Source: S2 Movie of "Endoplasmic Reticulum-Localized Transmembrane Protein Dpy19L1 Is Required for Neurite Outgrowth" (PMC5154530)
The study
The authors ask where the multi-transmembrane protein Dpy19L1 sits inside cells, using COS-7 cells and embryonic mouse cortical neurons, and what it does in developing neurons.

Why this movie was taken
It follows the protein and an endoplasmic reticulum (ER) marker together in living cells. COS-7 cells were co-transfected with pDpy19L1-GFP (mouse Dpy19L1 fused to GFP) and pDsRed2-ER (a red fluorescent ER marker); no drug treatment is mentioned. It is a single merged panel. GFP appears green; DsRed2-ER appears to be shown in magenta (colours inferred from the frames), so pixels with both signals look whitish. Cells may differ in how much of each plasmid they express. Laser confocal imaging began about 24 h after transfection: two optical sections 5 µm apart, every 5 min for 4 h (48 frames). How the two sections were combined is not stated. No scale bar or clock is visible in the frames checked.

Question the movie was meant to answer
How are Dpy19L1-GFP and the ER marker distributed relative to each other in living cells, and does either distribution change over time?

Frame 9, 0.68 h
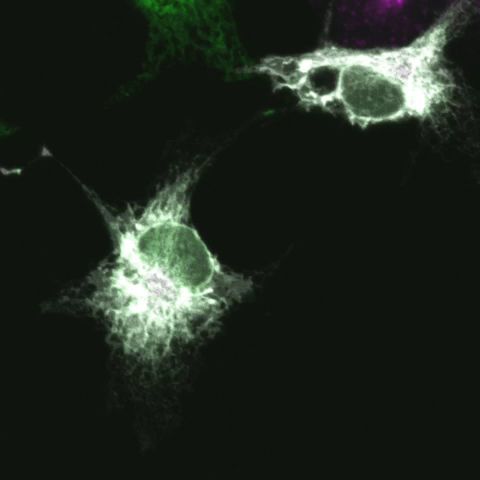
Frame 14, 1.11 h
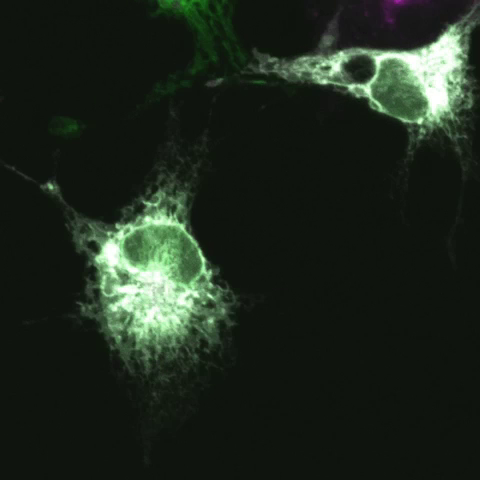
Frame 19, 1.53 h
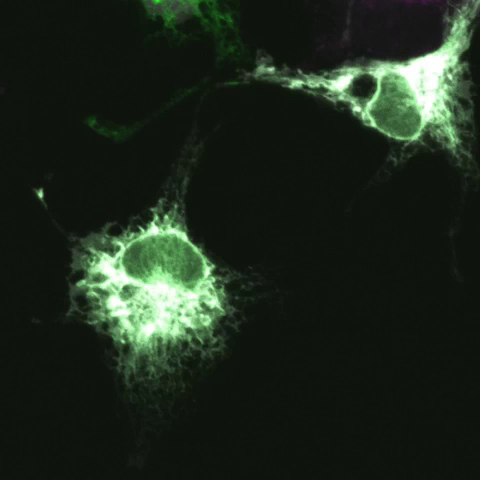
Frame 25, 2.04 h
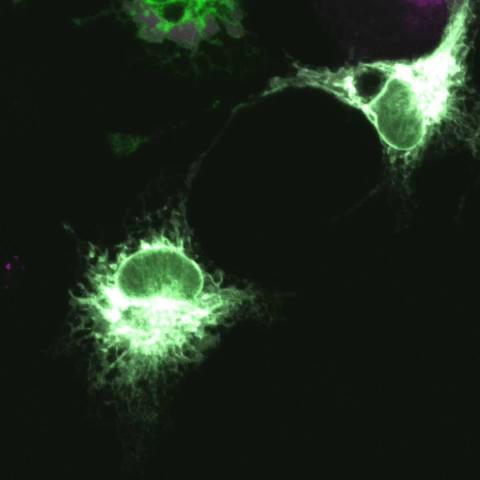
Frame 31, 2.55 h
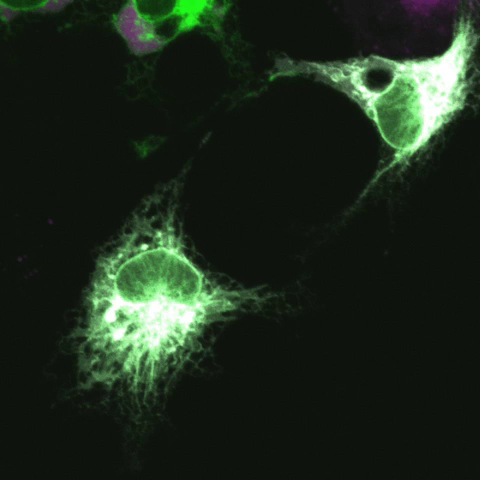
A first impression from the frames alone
The nucleus appears to rotate by roughly a quarter turn, carrying a small envelope-attached ring with it. Seen: a tiny ring lies at the bottom of the nucleus at about 0.43-0.51 h, on its lower-left edge by 0.85-1.11 h, on its left edge at about 2.1-3.1 h, and on its upper-left edge at 4.00 h. The nuclear long axis turns the same way, from nearly horizontal, to vertical by about 2 h, to tilted the other way by 4 h. Two independent cues agree, so rotation is more likely than the ring sliding along the envelope. Known: nuclei can rotate when microtubule motors or actin flow pull on the envelope. Inference: the rotation accompanies cell repolarisation, and the ring can serve as a fiducial. The notes mention nuclear shifting and the ring's persistence, but not rotation.

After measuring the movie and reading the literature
Nuclear outline turns a quarter turn; ring slips
In one of two measured monkey cells the outline of the nucleus turned by about a right angle over four hours, and a tiny membrane ring on its edge ended up displaced by the same angle but at different times, so the ring is not a fixed marker of rotation.

The test that would settle this, chromatin landmarks, cannot be run. The movie has no chromatin label, and the faint texture inside the nucleus gave erratic answers between real frames although the method recovered imposed rotations. What follows concerns outlines and membrane only.

The described movement is there, in 1 of 2 measured cells. The upper nucleus's outline turns clockwise on screen from near horizontal (-73 degrees, frame 6) through vertical to tilted the other way (+38, frame 48), about 110 degrees. Twelve segmentation settings agree within 10 degrees at start and end, though not around frames 35 and 44. The small ring moves from the bottom of the nucleus to its left, slightly upper, edge, about 105 degrees, followed by eye. The lower nucleus turns about 30 degrees the opposite way, so the field did not rotate.

The inference that two agreeing cues make the ring a fiducial fails in detail. Up to frame 25 the ring travels 92 degrees and the outline 56; from frame 25 to 47 the ring travels 12 and the outline 47. These mismatches, +36 and -34, exceed an assumed error of about 6 degrees. A mark fixed to a rigid nucleus cannot behave so: the ring slips, or the outline is partly remoulded by the vacuole that indents it, or both. Ring identity also has a weak link. Automatic tracking follows it forward to frame 34 and backward to about frame 40, then fails, so only the eye bridges the gap.

In the upper cell the ER mass and vacuole hardly turn between frames 6 and 25, then swing by about 100 and 91 degrees. The ER lag held in 24 of 24 settings, with half-turns at frames 33-38 against 17 for the nucleus. Two results limit this. In frames 2-6 the ER turned 23 degrees while the nucleus stayed still. And in the lower cell nucleus and ER turned together (half-turns at frame 17 and frames 14-23). Nucleus-first order is therefore a single-cell observation, 1 of 2.

My reading is that the envelope probably did rotate by at least 45 degrees (65%), mixed with slipping and reshaping; deformation alone remains open. Motor, actin and Dpy19L1 involvement are untested.

S1 Movie is the same recording and S3 a fixed stack, so there is no independent repeat. The paper's text and Fig 1D do not report the turn; S1 Fig and Fig 2 show fixed cells. Nuclear reorientation during polarisation is established (PMC5974301; review PMC6527386). This is a clear, modest case of a known behaviour.

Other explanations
1. Deformation of the outline without turning of the contents: for, vacuole contact, aspect-ratio changes, ring almost still after f25; against, ring and outline both move early. About 25-30%; not excluded, as no chromatin is seen. 2. Ring sliding on the envelope: needed in part unless the outline deforms, since the ring departs from the axis by about 35 deg in each half; it cannot by itself turn the outline. 3. Early and late rings being different structures: about 15-20%; eye tracking is continuous, but neither automatic track crosses f35-39, and identity is also weak at f8-9 and f19. 4. Whole upper cell turning as one block: against, ER mass and vacuole lag in 24 of 24 ER settings. In the lower cell, however, nucleus and ER mass do turn together. 5. Stage or field rotation: excluded by the opposite turn of the lower nucleus.

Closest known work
Nearest opened: PMC5974301 (passages). It states that fibroblast nuclei show restricted x/y rotation as front-rear polarity is set, so that the nuclear long axis meets the future migration axis, and that dynein-microtubule rotation is opposed by the actin cap and intermediate filaments. Same: in-plane reorientation of the nuclear axis. Differs: other cell types, no envelope ring, and no ring-versus-outline or ER timing in the passages read. What is left as new: only a single-cell description of ring slippage and of the ER following late. Levy and Holzbaur 2008, Gerashchenko 2009 and Wu 2011 appear in its reference list; not found in search, not opened. PMC6527386 (passages): review, rotation alternating with translocation in migrating cells. PMC6050267 (search opening only): keratocyte stress fibres rotating as a wheel, a different process.

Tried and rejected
Interior texture as a chromatin stand-in: imposed rotations recovered (cc 0.97-0.99), but real consecutive frames gave cc 0.41-0.70 with erratic steps, unrelated frames 0.22-0.40; uninformative. Automatic ring tracking over the whole movie: failed in both directions around f35-39. Ring as a fixed fiducial: rejected. Nucleus leading the ER as a general rule: rejected, 1 of 2 cells. S1 Movie as a repeat: same recording. Lower-nucleus tracking with a wrong seed was redone. Vacuole as a landmark: rejected for early frames, as it first slides about 50 deg the other way in f1-6.

